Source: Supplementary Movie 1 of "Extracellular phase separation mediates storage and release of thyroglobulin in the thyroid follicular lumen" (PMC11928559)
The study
Thyroglobulin (Tg), the large glycoprotein precursor of thyroid hormones, is stored at very high concentration outside cells, in the lumen of thyroid follicles. The authors mix purified human Tg with salt and a crowding agent, and use microscopy to examine the physical properties of the protein-dense bodies (condensates) found in these mixtures.

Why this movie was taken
It is part of the basic physical description of Tg condensates in vitro; there are no cells. Green is Tg labelled with Alexa Fluor 488, so brighter green means more labelled protein. The sample is stated for the matching figure as 10 µM Tg, 250 mM KCl and 4% w/v PEG 20k in 50 mM HEPES buffer, pH 7.5. It sits in a small PDMS well on a glass coverslip, sealed against evaporation, and is imaged on a confocal microscope. Single panel; scale bar 20 µm. The frame interval, total duration and time since mixing are not given, and no clock is printed.

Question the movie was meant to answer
How do the condensates behave over time, in shape, size, movement and contact with one another, and is this what a liquid or a solid would do?

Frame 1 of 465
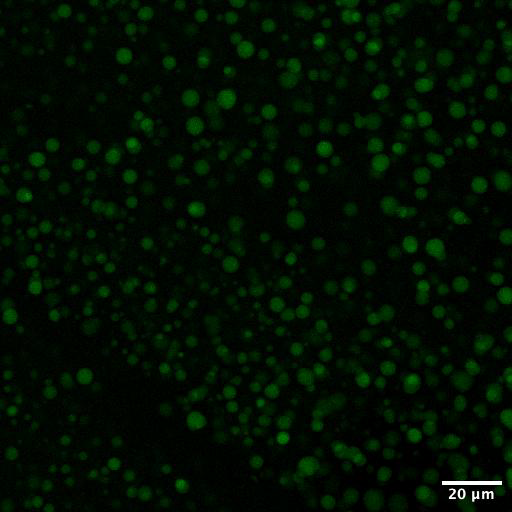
Thyroglobulin has already separated into a protein-dense phase dispersed through a much more dilute one: hundreds of mostly round condensates, roughly 2 to 7 µm across, carry the Alexa 488 label, while the solution between them is nearly dark. Tg is a glycoprotein dimer of about 660 kDa. In the thyroid, follicle cells secrete it into the lumen, where it is iodinated and stored until the cells take it back up and digest it to release hormone. Here, with no cells, PEG probably drives demixing by taking up volume and pushing Tg molecules together, while KCl screens their charges and so tunes how they attract or repel.

The round outlines suggest that surface tension shaped these bodies while their protein could still flow, but they do not show that it flows now. Several condensates touch or form elongated pairs and short chains. These could be droplets caught merging, gel-like bodies that stuck without relaxing, or neighbours overlapping at different depths; the many dim, soft-edged bodies probably lie out of the focal plane. The range of sizes fits a population that has not coarsened into a few large drops. The test is what follows contact: a liquid pair should round up into one larger sphere, whereas solids should keep their joined outline.

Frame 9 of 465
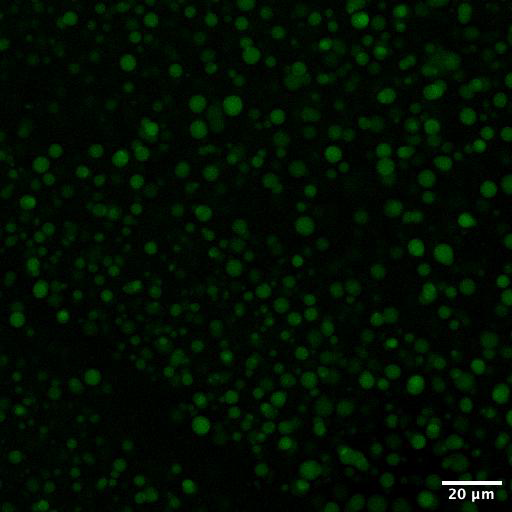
The surrounding solution is flowing and carries the condensates along, while a joined one becomes more compact, the first hint that their protein can still flow. Most bodies shift about 2 to 3 µm in roughly the same direction, too coherent for independent Brownian motion. Their speeds differ, from under 1 µm to nearly 4 µm over the interval, so stage drift alone, which would move everything equally, does not explain it; condensates at different depths probably sit in faster or slower layers. They are clearly not locked into a rigid network fixed to the glass.

Within the flow, a large condensate right of centre changes from a body with a small side lobe to a smoother oval. Surface tension pulling Tg from a narrow neck into a rounder body would do this, as in late-stage droplet fusion, though tilting or a change in focal depth could also shorten an outline. A tailed neighbour just above it keeps a short tail. Other touching pairs, including a doublet nearby, remain distinct; they may lie at different depths, be slow to merge, or be gel-like. The population has not visibly coarsened.

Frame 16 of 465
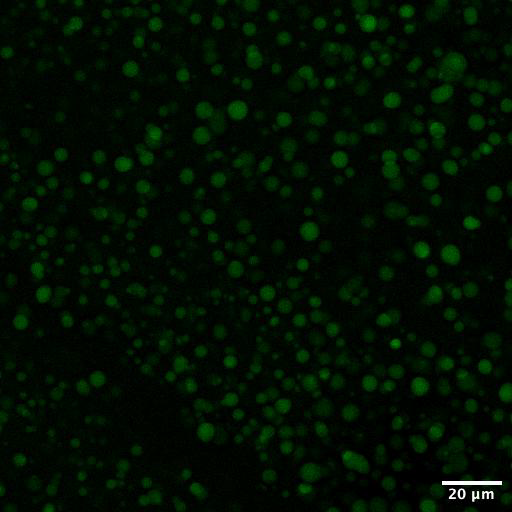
Surface tension still appears to be reshaping some Tg condensates, but slowly and unevenly. The large oval right of centre is now closer to round, and a knobbly, elongated body near the bottom has smoothed into a capsule, as expected if Tg flows from the neck into the joined body. Its tailed neighbour still has a distinct point. The nearby doublet keeps a clear boundary between its two bodies, and an elongated condensate in the upper right stays elongated. Such slow relaxation would fit a viscous or partly gelled protein phase, although the doublet's members may simply not be fused.

The population moves on together by roughly 2 µm. A large, diffuse body in the upper right sharpens while others blur, suggesting that condensates also change depth, probably by settling or flow. Contacts seen in one optical plane therefore remain ambiguous.

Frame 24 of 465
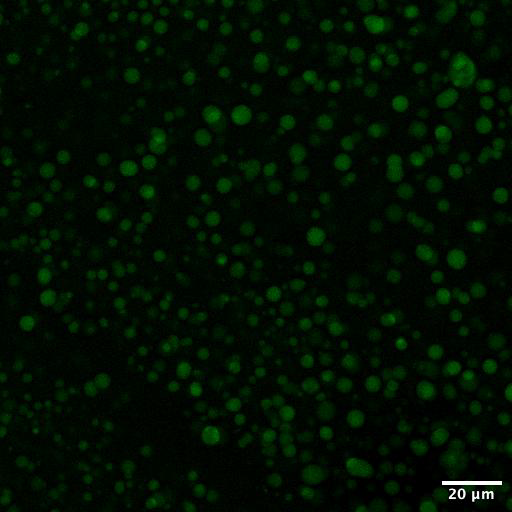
At least one touching pair now seems to be joining. The doublet right of centre, whose members had kept a clear boundary, becomes a continuous peanut with only a shallow waist. That fits fusion: the interface opens, then surface tension draws Tg into the neck. This weakens my suggestion that its members were simply unfused neighbours, although one tilting relative to the other could also hide the boundary. Rounding lags behind joining: the capsule near the bottom and the elongated condensate in the upper right keep their shapes, so relaxation still looks slow, as in a viscous or partly gelled phase.

The large upper-right body, now in sharper focus and roughly 8 by 11 µm, shows brighter and darker patches. It may be several condensates incompletely merged, or one enclosing pockets of dilute solution; overlap in depth is also possible. The shared drift continues by about 2 µm, bringing new overlaps that are not necessarily contacts.

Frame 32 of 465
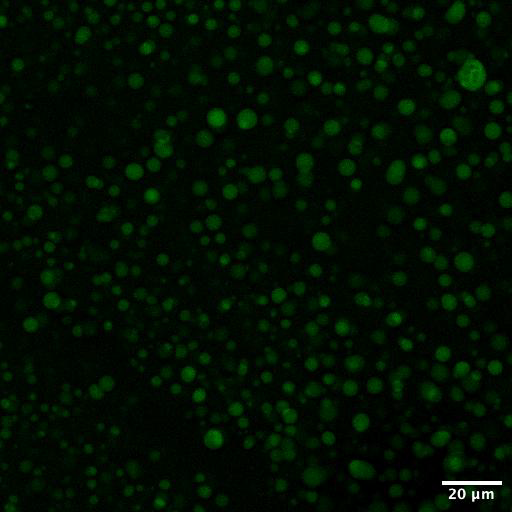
Two Tg condensates have now merged into one relaxing body: the peanut-shaped doublet right of centre loses its waist, becoming a smooth oval about 8 to 9 µm long. It shortens and widens gradually, as expected if surface tension draws protein from the ends into the neck. This is the movie's clearest sign of liquid-like flow so far and argues against simple sticking of rigid bodies. The oval is not yet a sphere, and without a time scale its viscosity cannot be judged.

The large, patchy upper-right body also rounds up but keeps its internal texture, so its outline may relax faster than its contents mix, or trapped dilute solution may persist. Elsewhere, an elongated body beside a large round condensate, lower right of centre, resolves into two separate bodies. They were probably overlapping or only loosely touching, so an elongated outline is not itself evidence of fusion. The capsule near the bottom still barely changes, and the shared drift continues.

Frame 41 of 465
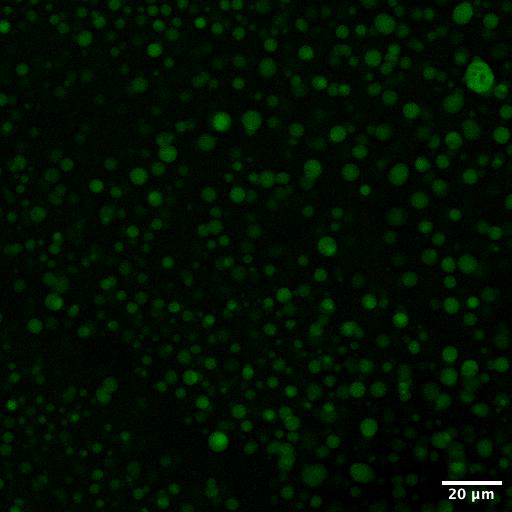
Surface tension is now rounding several merged Tg condensates at once, which strengthens the case for a liquid. The fused doublet right of centre continues toward a sphere, its length falling to about 1.25 times its width. An elongated condensate near the upper edge, also lobed when it first came into focus, relaxes in step with it from about 1.5 to 1.25, and the stubborn capsule near the bottom shortens and thickens. Because differently oriented bodies all become rounder, tilt is a less likely explanation, and the capsule looks slow rather than arrested. The doublet and the upper-edge body are of similar size and round at a similar pace, as two drops of the same liquid should.

The large patchy body in the upper right does not follow this trend. It now shows a distinct dark pocket and a blunt tip at its top. The pocket is probably trapped dilute solution. The tip may be a small neighbour joining or a protrusion entering the focal plane, so its earlier rounding may partly have reflected a changing optical section. The shared drift carries everything about 2 µm further, without obvious coarsening overall.

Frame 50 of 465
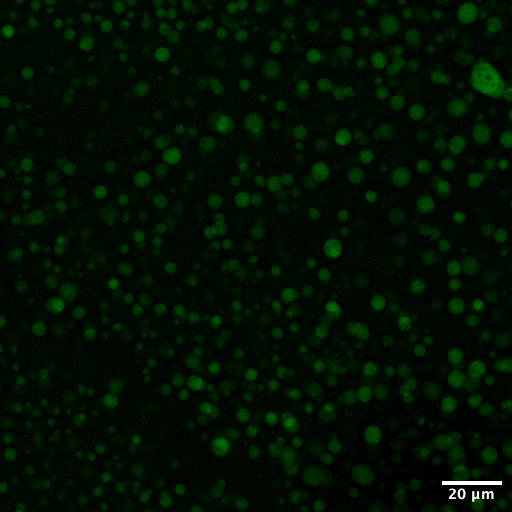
Surface tension is still pulling merged Tg condensates toward spheres. The fused doublet right of centre and the once-elongated condensate near the upper edge are now nearly circular, and a dim oval body below the large patchy one loses its tapered side and becomes round. The capsule near the bottom keeps relaxing slowly. Below and right of centre, a lobed pair smooths into a short capsule, but its brighter member dims while the other brightens. Fusion would blend the two, so this looks more like drops at different depths crossing in one optical section.

The patchy body in the upper right does the opposite, stretching from a blunt oval into a teardrop whose lower end reaches a small neighbour. This may be a new bridge forming, with Tg beginning to flow between them, but overlap in depth remains possible. Its dark pocket now looks like smaller, streaky gaps, so trapped solution may be moving or leaving the optical section. Since it also keeps a pointed top, it may be a stiffer or still-merging cluster rather than one simple drop. The shared drift continues by about 2 µm.

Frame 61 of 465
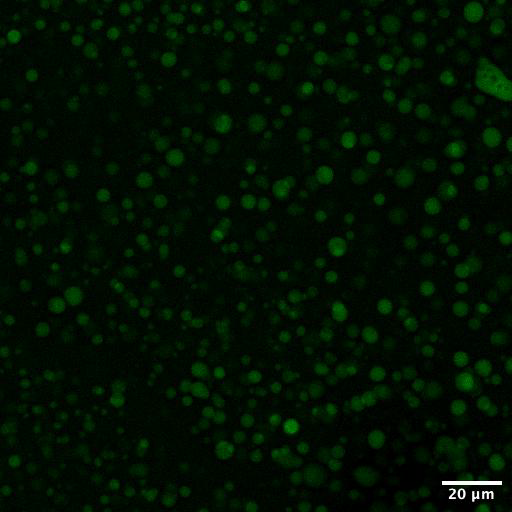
Joined outlines do not always mean fused Tg. The lobed pair below and right of centre comes apart: one member dims and trails behind while the other sharpens and moves ahead, leaving a round drop about 5 µm across beside a fainter one. They were carried past each other at different depths, each keeping its own protein. Just above them, a bright body and its small neighbour become one upright oval, perhaps an early fusion.

Proximity alone is equally unreliable. A row of condensates in the lower right closes into a chain whose members stay distinct, while a brighter body inside a dim halo near the right edge is probably two overlapping in depth. The capsule near the bottom remains oval.

The patchy upper-right body now forms a wedge cut off by the field edge, its interior more even apart from small dark pores. It may have joined its neighbour, but its angular outline suggests a stiff or incompletely relaxed cluster, or a changing optical section.

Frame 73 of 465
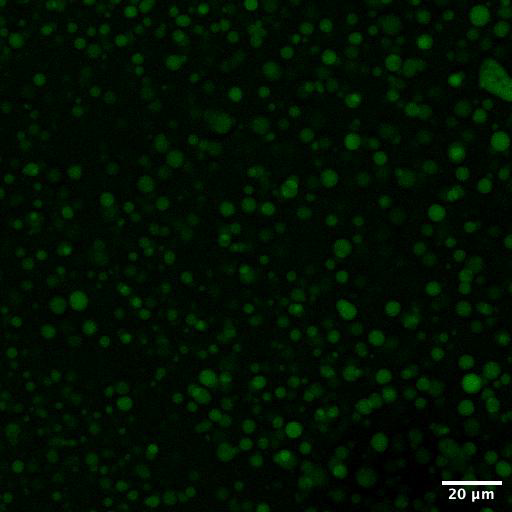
Fused Tg condensates keep their rounded shape, but few new mergers complete, so contact is still much more common than fusion. The doublet that joined right of centre remains a single round body as the shared drift carries it about 2 µm, which supports true merging over chance overlap. The lobed pair below it makes the contrast clear: its members are now two well-separated drops. The upright oval above them turns oblique and becomes a smooth, pear-like body about 7 µm long with no visible internal boundary. It may be a slowly relaxing fusion product, though rotation or a changing optical section also alters its outline.

The bright body near the right edge loses its dim halo and sharpens. It could have absorbed the neighbour, but two bodies separating in depth is at least as likely. The chain in the lower right keeps its divisions, perhaps because thin films of dilute solution still separate its members. The wedge in the upper right dims and its tip blunts, yet it stays angular, unlike the smaller drops, so it still looks stiff or incompletely relaxed.

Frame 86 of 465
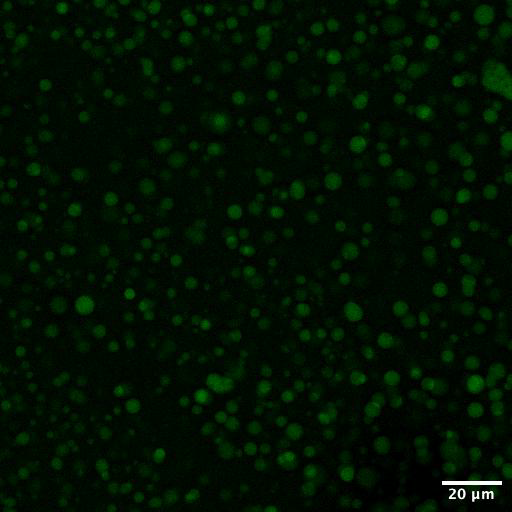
Surface tension is still drawing Tg out of lobes and necks, so slow liquid-like relaxation continues while new joining begins elsewhere. The pear-like body right of centre steadily loses its small lobe and becomes a plump oval about 6 by 7 µm, supporting the view that it was an unfinished fusion. Near the right edge, two stacked condensates close their boundary and form a short peanut with a shallow waist, probably an early merger. In the lower part of the field, left of centre, a large condensate and its dimmer neighbour now form one lobed body about 9 µm long; whether they are fused or overlapping depends on whether it rounds up.

Other apparent partners separate: a dim, irregular body close to the pear resolves into two, so it was probably a depth overlap or a loose contact. The upper-right wedge dims and grows a lumpier outline instead of rounding. A changing optical section could explain this, but it still resembles a stiff or incompletely merged cluster. The shared drift persists at about 2 µm.

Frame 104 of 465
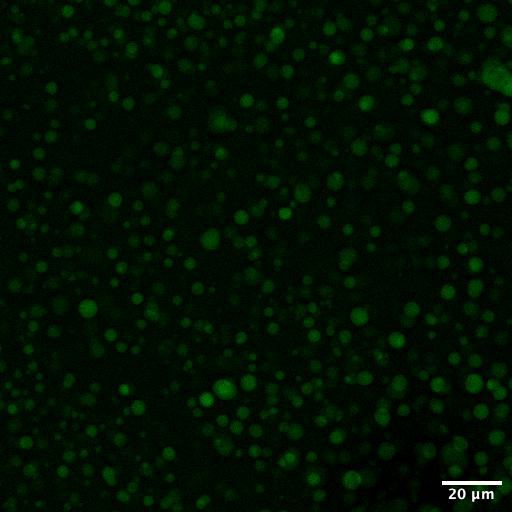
Surface tension completes the mergers flagged last time, which strengthens the case that Tg in these condensates flows. The lobed body left of centre in the lower field smooths stepwise into a broad, nearly round drop, so its two parts were fused rather than overlapping. The pear-like body right of centre becomes nearly round, more slowly, and the stacked pair near the right edge loses its waist and ends as a single plump oval, still about 1.3 times longer than wide.

The solution's flow is uneven and is dying down. Most condensates travel about 2 to 3 µm, a large one at left moves about half that, and a large one near the right edge barely moves; the laggards may be nearer the glass or touching it. That distance now takes 18 frames rather than the first 8, so if frames are evenly spaced the flow has halved, as a disturbance left by mixing or loading would. A large oval that appears left of centre within a few frames probably moved into focus, not grew. The upper-right wedge stays angular and nearly stationary.

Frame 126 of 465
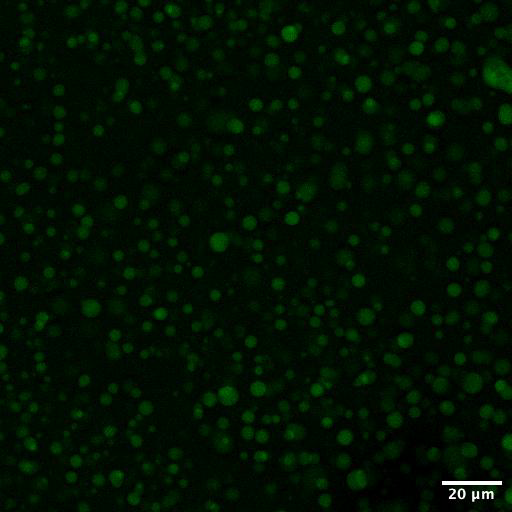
Tg is still flowing within joined condensates: the stacked pair near the right edge, already one body, goes on rounding slowly. The broad drop left of centre in the lower field is now nearly circular, about 7 µm wide, and holds that shape, though it also dims, so it may be changing depth. Its small neighbour stays beside it without visibly merging, so proximity is still not enough.

Other joined outlines come apart. A lobed body in the lower right quarter first looks brightest where its parts overlap; then its dim upper part moves off, leaving a round drop about 5 µm across. Summed light from two depths would do this, whereas a fused lobe would be drawn in. A dim, tailed body above centre likewise resolves into a diffuse patch and a sharper drop beside it.

The upper-right wedge now has a smoother, blunter end. If this is not just a new optical section, the wedge is relaxing slowly, which would weaken my reading of it as stiff. Uneven movement persists: large bodies at left and near the right edge lag behind neighbours travelling 2 to 3 µm, again favouring flow over stage drift alone.

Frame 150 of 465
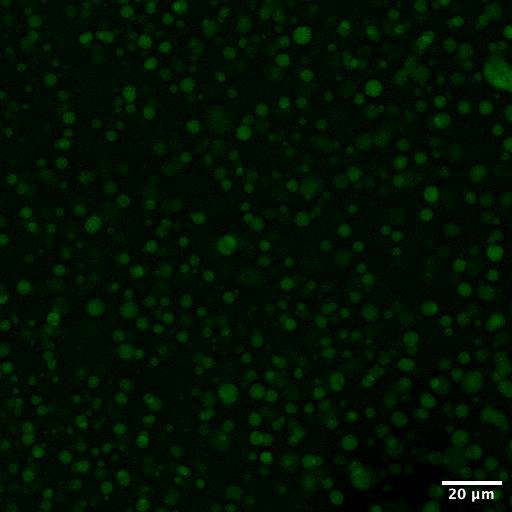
Tg is still flowing within joined condensates while the surrounding solution carries the population along. Right of centre in the lower field, a capsule about 6 µm long first shows a slight waist, then loses it and shortens into a plump oval, as in the earlier fusions. Left of centre, two small bodies touch, become a doublet, then a capsule, and end as one smooth oval. That ordered sequence makes fusion likelier than a focal change. By contrast, a lumpy, elongated body just below the capsule stays elongated.

The small neighbour of the large condensate below centre dims but remains faintly visible at its side, and the large body does not widen. It has probably left the focal plane rather than fused. Depth changes occur elsewhere too: one drop right of centre fades while another near the right edge brightens.

Speeds vary between close neighbours, from nearly still to more than 5 µm, rather than from one side of the field to the other. This mixture favours flow that changes with depth over stage drift. The upper-right wedge hardly moves, but its end is rounder, consistent with slow relaxation.

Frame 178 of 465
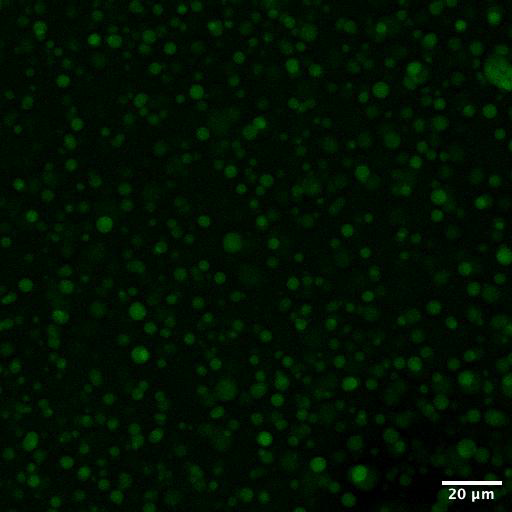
Tg continues to flow within joined condensates, and several more bodies end as spheres. Below centre, two side-by-side doublets each give way to one round body 4 to 5 µm wide and then stay round. Both fit fusion, though the products also brighten, so part of the change may be drops moving into focus. The oval at left and the capsule right of centre in the lower field round up too, as expected if surface tension is still acting.

In the lower left, a lobed body also takes on a round outline about 6 µm across, but the small partner stays visible as a brighter spot moving inward across the larger drop. Two fluids that had merged should mix or at least form one smooth body, so this is more likely a small drop passing above or below a larger one.

The lumpy, elongated body below the capsule fades before it can show whether it would relax. In the lower right, a bright drop sits within a dimmer, larger halo, more likely overlap in depth than one condensate enclosing another. The large condensate below centre dims and hardly moves, while some drops at left travel 4 to 5 µm, as expected if flow varies with depth. The upper-right wedge stays nearly fixed and has not become a sphere.

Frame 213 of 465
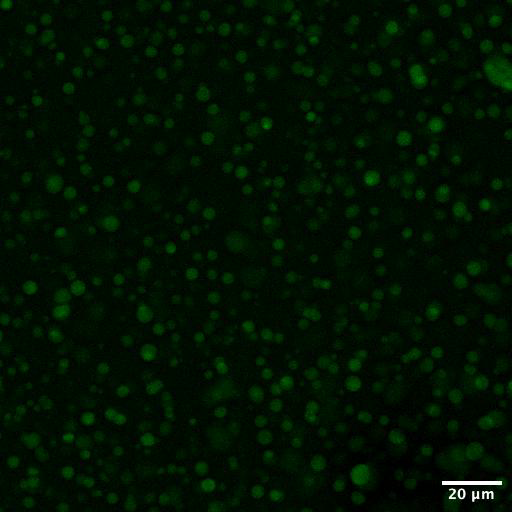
Tg still flows within joined condensates, and differing speeds now bring partners together. The oval right of centre in the lower field rounds into a sphere about 5 µm across. Farther right, a small drop catches up with a slower one; the pair forms an oval, then a nearly round body. This fits collision and fusion, but unequal speeds may also mean different depths, so one could have passed behind the other. In the upper right, a close doublet becomes a capsule about 8 µm long, probably an early merger that has not rounded.

In the lower right, the bright drop expands to fill most of its halo. Fusion is possible, but a larger drop coming into focus would look the same. Several broad, faint bodies and the upper-right wedge barely move while sharper drops travel 2 to 3 µm. These laggards have probably settled on or near the glass, where flow is slow and adhesion could oppose rounding, so the wedge's shape need not mean its protein is stiff.

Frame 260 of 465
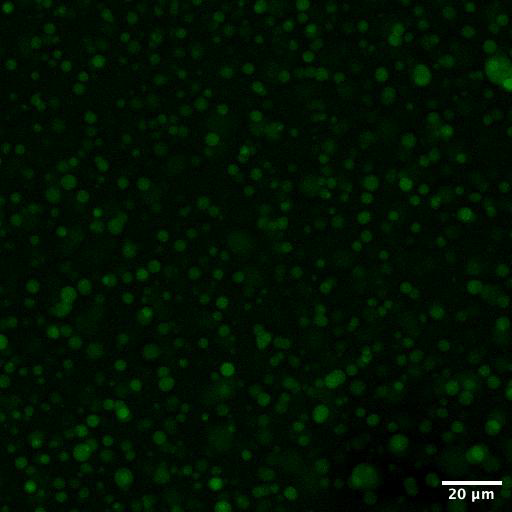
Tg keeps flowing within joined condensates, but rounding now takes many more frames than it did early on. In the upper right, the capsule of the last note broadens steadily, its length falling from about 1.6 to 1.3 times its width, yet it is still oval, whereas the first doublet passed from 1.6 to nearly round in about 20 frames. It hardly changes place, so whatever holds it there does not stop its protein flowing, though drag from the glass could slow it. A lobed body below centre likewise becomes one smooth oval without finishing as a sphere. If frames are evenly spaced, the protein may be growing more viscous.

Just below centre, neighbours crowd together and end as a triangular body, probably several drops beginning to merge, though overlap is possible. In the lower left quarter, a lobed doublet only appears to become one drop: one member dims and remains as a fainter body beside the other, as expected of drops at different depths.

Near the lower edge, a bright drop and its halo become one broad, evenly dim body; mixing or a focal change could explain this. The upper-right wedge looks rounder, but a bright drop now overlaps its edge.

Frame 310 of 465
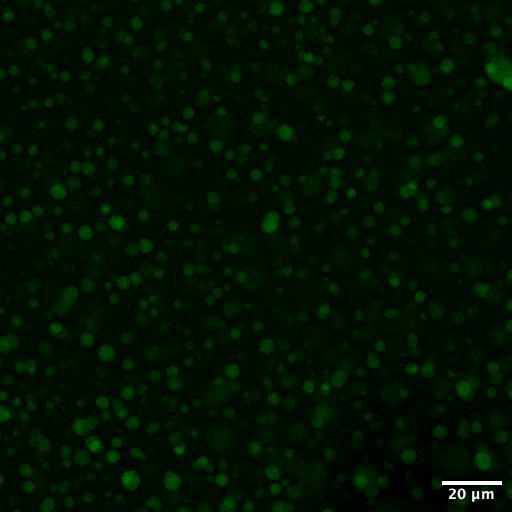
Tg flow resolves the triangular cluster just below centre: its corners round off early in the interval, and the resulting single drop, about 5 µm wide, then keeps its shape. That supports true fusion over overlap. Above it, a short row of small bodies draws together into one plump, slightly lobed oval about 6 by 7 µm, probably another merger.

Relaxation is uneven from drop to drop. Below centre, another joined body stays an oval about 1.4 times longer than wide to the end of the interval, while the nearly stationary capsule in the upper right gets only a little rounder as it dims. Greater viscosity, contact with the glass, or both could hold these back.

Other apparent partners are only passing. In the lower left, a bright, compound-looking body separates into distinct drops, while a stacked pair farther right travels together without joining. Speeds still differ, with some drops moving 5 µm and others under 2 µm. The large elongated body at left barely moves, stays about 12 µm long and dims, so it shows no completed rounding. Near the lower edge, a bright drop again lies within the broad dim body, making overlap likelier than the mixing I suggested last time.

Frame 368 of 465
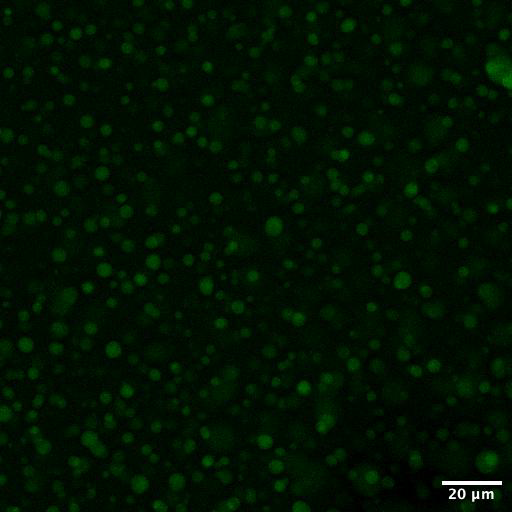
Surface tension finishes the merger noted just below centre: the plump, lobed Tg body passes through a pear shape to a sphere about 6 µm wide while moving only about 2 µm. This gradual rounding makes fusion likelier than drops merely crossing the focal plane. It takes most of the interval, several times more frames than similar-sized drops needed early in the movie. Right of centre, a two-lobed body also becomes round, about 5 µm across, over roughly 40 frames. If frames are evenly spaced, Tg now flows more slowly, as other condensates do when they mature (PMC10226127), though lingering near the glass could also slow these drops.

In the lower left, a lumpy cluster ends as a capsule about 10 µm long, perhaps a merger not yet relaxed. The large, nearly stationary body at left now looks shorter and broader; slow rounding is possible, but it is dim and poorly defined.

Near the lower edge, a bright drop changes position within the nearly fixed dim body, favouring overlap in depth. The upper-right wedge stays in place. Small condensates remain abundant, so local fusion has not produced obvious overall coarsening.

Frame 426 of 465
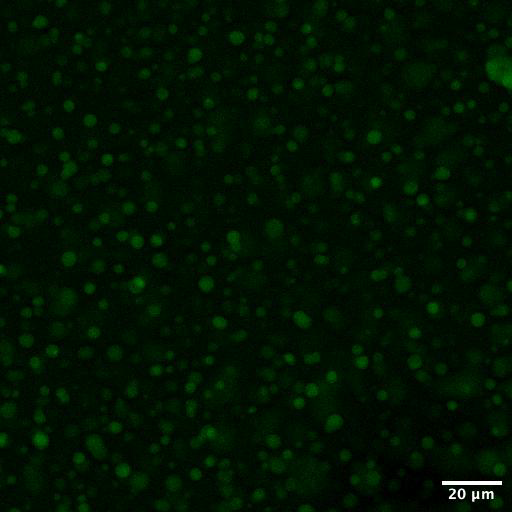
Tg flow carries another fusion from contact to a single body, but now very slowly. Just right of centre in the lower field, a drop and its smaller neighbour touch, become a peanut, then a capsule, and finally an oval about 4 by 6 µm, still 1.5 times longer than wide, while moving only slightly. This ordered sequence is hard to explain by overlap: a neck probably opened and surface tension drew protein into it. A nearby upright oval, almost stationary, rounds into a sphere about 5 µm wide. The lower-left capsule shortens from about 10 to 8 µm, supporting a slowly relaxing merger, though it also dims.

Other pairs do not relax. Left of centre, a drop coincides with a dimmer one and briefly looks single, then lumpy again, so overlap is likelier than fusion. Near the lower right corner, a bright drop now lies at the edge of a broad, dim body, again suggesting separate depths. Two large round condensates fade almost in place, probably leaving the focal plane by settling. The upper-right wedge remains fixed.

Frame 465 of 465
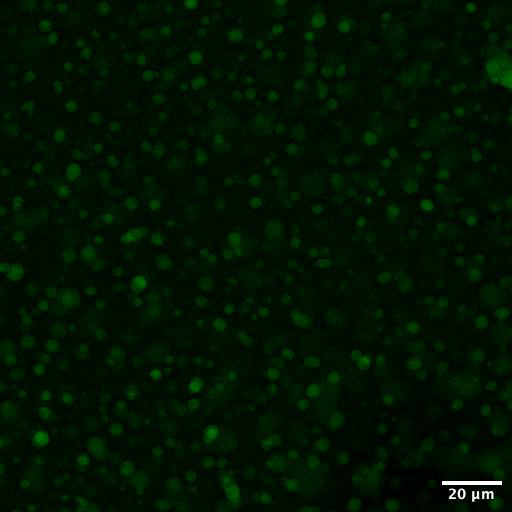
Thyroglobulin condensates are still meeting as the movie ends, but both their transport and their relaxation have become slow. At left, two neighbours in a row close their gap and become one elongated body about 9 µm long, while the third drop stays separate. Its uneven brightness and lack of rounding leave early fusion or overlap open. Below it, a bright drop keeps a dimmer partner showing from behind it throughout, so these two overlap rather than fuse. The oval right of centre in the lower field dims and hardly rounds further, remaining about 1.4 times longer than wide. A capsule near the centre fades while still elongated, leaving its fate unresolved. Most drops now move only about 1 µm in 39 frames, roughly a tenth of the early pace if frames are evenly spaced, so the solution is nearly at rest.

Across the movie, repeated passage from contact to neck, oval and sphere shows that many condensates behave as liquids, yet later mergers round several times more slowly than early ones. Ageing toward a more viscous or gel-like state is one explanation; drag from the glass is another. The nearly fixed wedge never becomes a sphere, so adhesion or locally stiffer protein remains possible there. Small drops remain abundant: contact does not always lead to fusion, and local mergers have not visibly coarsened the population.

